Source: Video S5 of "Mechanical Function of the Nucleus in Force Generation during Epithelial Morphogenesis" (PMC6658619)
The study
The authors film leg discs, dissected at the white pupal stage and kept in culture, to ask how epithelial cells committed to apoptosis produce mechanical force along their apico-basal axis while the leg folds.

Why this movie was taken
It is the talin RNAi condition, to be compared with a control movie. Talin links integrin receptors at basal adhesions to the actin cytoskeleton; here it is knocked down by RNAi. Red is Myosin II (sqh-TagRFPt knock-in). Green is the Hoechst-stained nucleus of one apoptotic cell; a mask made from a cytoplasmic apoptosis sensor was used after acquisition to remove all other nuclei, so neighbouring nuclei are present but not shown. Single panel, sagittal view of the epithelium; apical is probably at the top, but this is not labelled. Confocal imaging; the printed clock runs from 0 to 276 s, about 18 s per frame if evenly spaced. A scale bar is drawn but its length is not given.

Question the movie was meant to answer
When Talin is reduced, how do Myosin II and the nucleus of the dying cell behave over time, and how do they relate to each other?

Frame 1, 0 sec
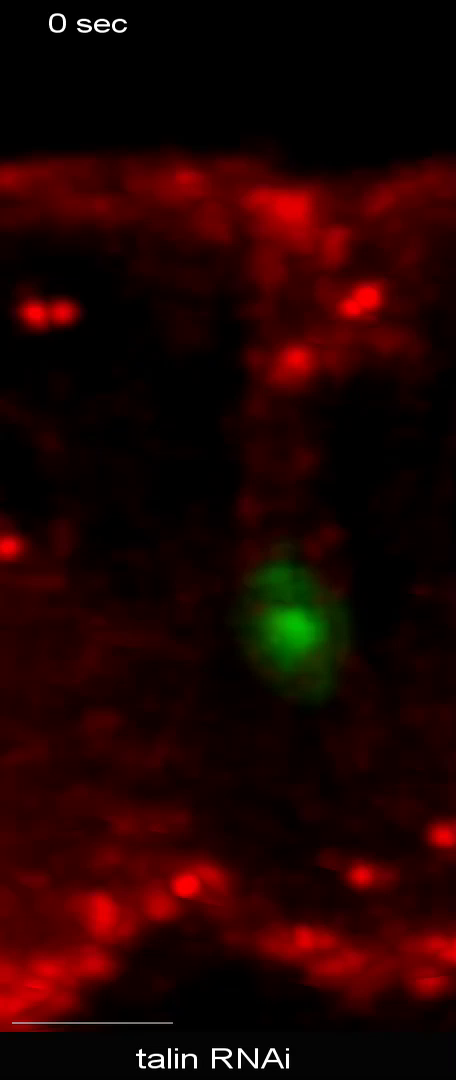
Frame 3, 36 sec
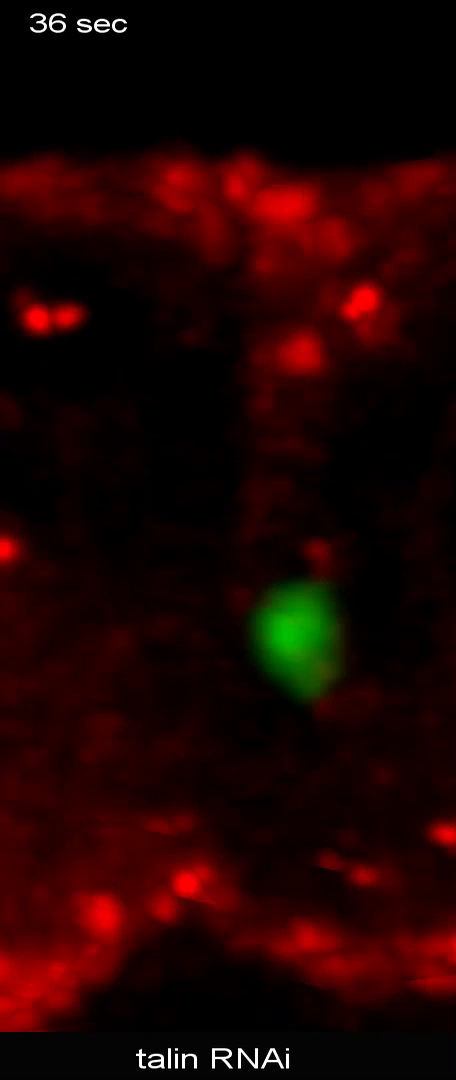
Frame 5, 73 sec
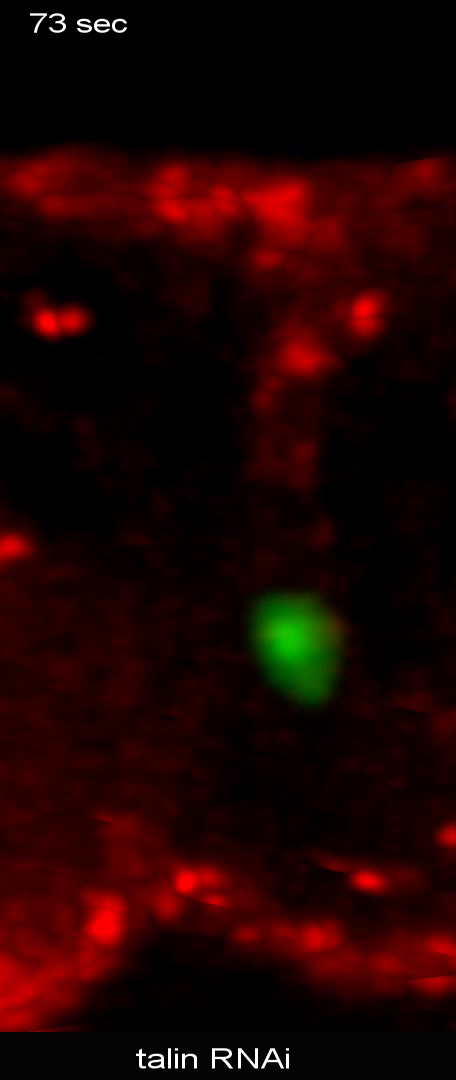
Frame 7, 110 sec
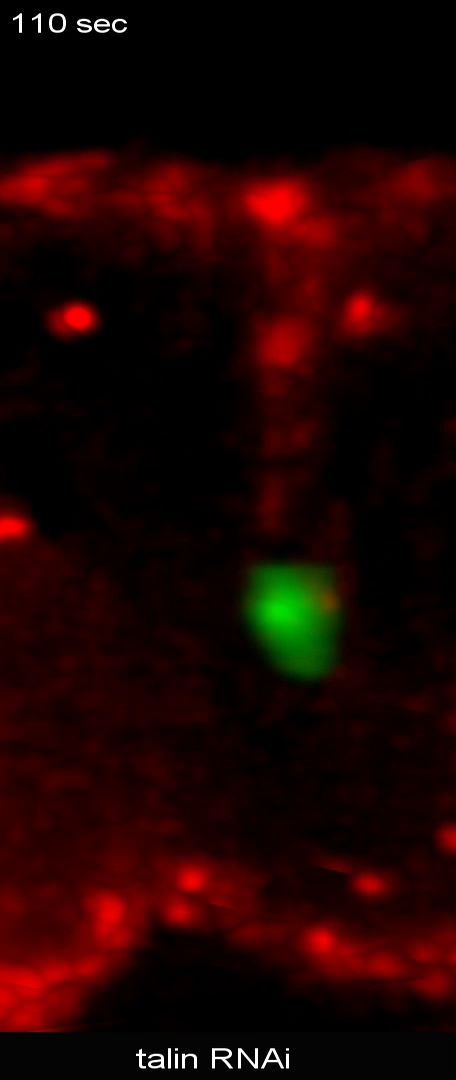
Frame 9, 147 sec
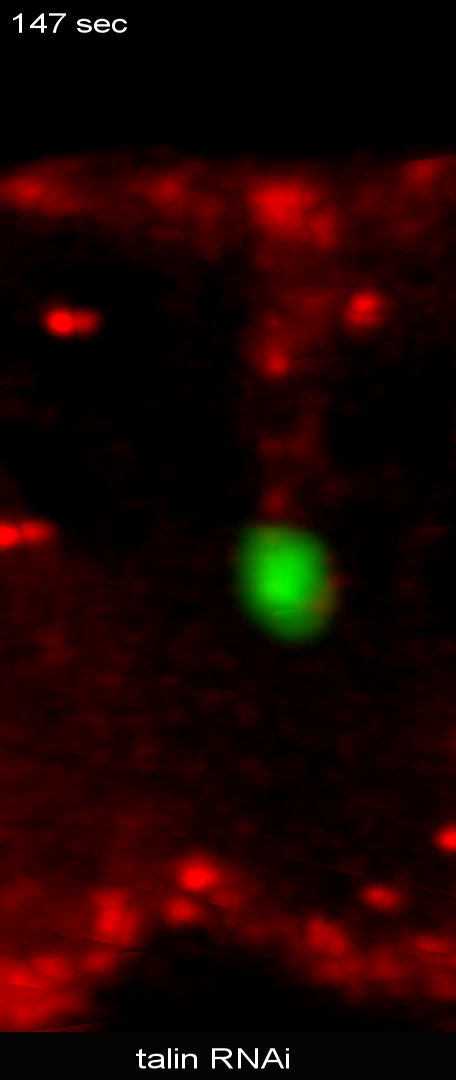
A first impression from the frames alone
Column shortens mainly below a nearly stationary subapical Myosin II clump, which may be a side anchor. Seen: a Myosin II clump stays at nearly the same subapical height for most of the movie, although it blurs at 202-220 s and its identity is not certain. The nucleus closes most of the distance to it, while the stretch from the apical focus to the clump shortens far less. The clump lies near the height of the bright Myosin II spots in neighbouring tissue. Inference: if the column is held at this node by lateral junctions with neighbours, tension below it could pull the nucleus without reaching the apical surface. A flat apex would then not require a lost basal hold alone. The notes treat the column as a single element.

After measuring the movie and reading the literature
Dying cell's myosin strand shortens unevenly
In one dying fly leg cell with reduced talin, the strand between surface and nucleus shortens mostly below a myosin clump that barely moves at first, but whether that clump is gripped by neighbouring cells was not tested and its later movement speaks against it.

The tests that would show a side anchor (a junction marker, laser cuts above and below the clump, and more cells) cannot be run on these movies, and the one check available speaks against it. All numbers come from one cell.

What is seen is uneven shortening of the Myosin II strand that links the cell's apex to its rising nucleus. From frame 6 to 16 the upper stretch, apex to clump, shortens by 25% and the lower, clump to nucleus, by 72%. The contrast is sharpest in frames 6-12 (5% against 42%); later both shorten. Drift cannot explain this. The clump dims and splits in frames 12-14 and then lies about 20 px higher, so calling it one object throughout is an inference.

The clump does not behave like a point fixed to the neighbours. Bright spots beside the cell drift basally while it moves apically, and the offset to the right-hand one goes from 59 px to 1 px, mainly after frame 12. A hold during frames 1-12 only is not excluded. Late on, the clump lies 22-28 px to the side of the strand. Since only nuclei were masked, it could belong to another cell.

Myosin is redistributed, not lost. With local background the column total is the same at start and end, while the lower stretch halves in total and doubles in density, and the upper part gains. This fits ordinary compaction of a non-uniform strand. Spots in the lower stretch give mixed evidence: one seems static, one moves up as contraction predicts, one moves basally, and the static one is lost under a stricter link limit. I therefore do not claim how the lower stretch shortens.

The control does not repeat the pattern: no static bead through the climb in 1 of 1 testable movie, at 46 s per frame.

Fig. 5B of the source paper shows what appears to be this cell, with the clump drawn as a bulb of steady height and the cable end retreating apically, undiscussed in the text. Its cable cuts release the apex and, in 9 of 16 cases, the nucleus, so tension does reach both ends in cells with a cable; talin RNAi was not cut. Figs 4 and 7 add no intermediate anchor. Eight literature searches gave no segment-by-segment account; PMC6609679, the nearest other paper opened, has tensed cables only.

What is left as new is small: segment lengths and Myosin redistribution in one cell. A kymograph of strand spots with a membrane marker in many cells would be the next test.

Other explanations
1) Side anchor through neighbours' junctions (the proposal). For: clump fixed within 14 px for frames 1-12 while the stretch below shortens 42%. Against: it moves opposite to neighbouring spots, offset changing by 58 px; Fig. 6 cuts of the cable release the apex (13 of 14 cables recoil) and move the nucleus basally in 9 of 16, though not in talin RNAi and not below a clump. Needed and not possible here: junction marker, membrane marker, cuts above and below the clump, more cells. About 0.15, not excluded.
2) The clump is a neighbour's or a separate lateral Myosin body projected beside the strand. For: 22-28 px to the side of the strand in frames 15-16; drawn as a side bulb in Fig. 5B; Fig. S4 masks nuclei, not Myosin. Against: it moves apically when neighbours' spots go basally. About 0.2.
3) Nucleus consumes or passes the strand at its own end, upper spots static. For: the y=427-452 spot (RMS 8 px to fixed, 36 px to uniform contraction). Against: total Myosin is kept, the link breaks at 15 px, a moving lower spot exists, and my linker favours static spots because it lost a synthetic moving one after frame 10 or earlier. About 0.1.
4) Successive Myosin pulses read as one clump: dim and split in frames 12-14. About 0.05 as the whole account.
Drift or display artefact: excluded for the main numbers.

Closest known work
PMC6658619 (opened): nearest; same cell, cable shortening and nuclear rise shown, bulb drawn. Left as new: only the segment lengths and the redistribution of Myosin within the strand, in one cell.
PMC6609679 (opened at keyword passages): tensed apico-basal Myosin cables in EMT cells; no subapical hold or segment lengths in those passages.
Abstracts only, not opened: PMC10959524 (septate junction damage and Myosin II), PMC12402285 (Myosin in amnioserosa delamination), PMC5783953 (theory of contracting actomyosin with turnover); none describes this in its abstract.

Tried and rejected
My first draft claimed shortening at the nuclear end with static spots. Withdrawn as the main reading after a check: total Myosin is kept, the static lower spot depends on the link limit, another lower spot moves, and the linker is biased to static spots. The random-peak null (0 of 20,000) is too easy to rescue it. Shift tracking recovered synthetic contraction (-7, -21 px against -7.2, -21.4) but failed on real frames just above the nucleus. Drift rejected. Micrometres not used, since the movie bar has no length. Left-doublet x jumps between its two dots, so only its height was used.

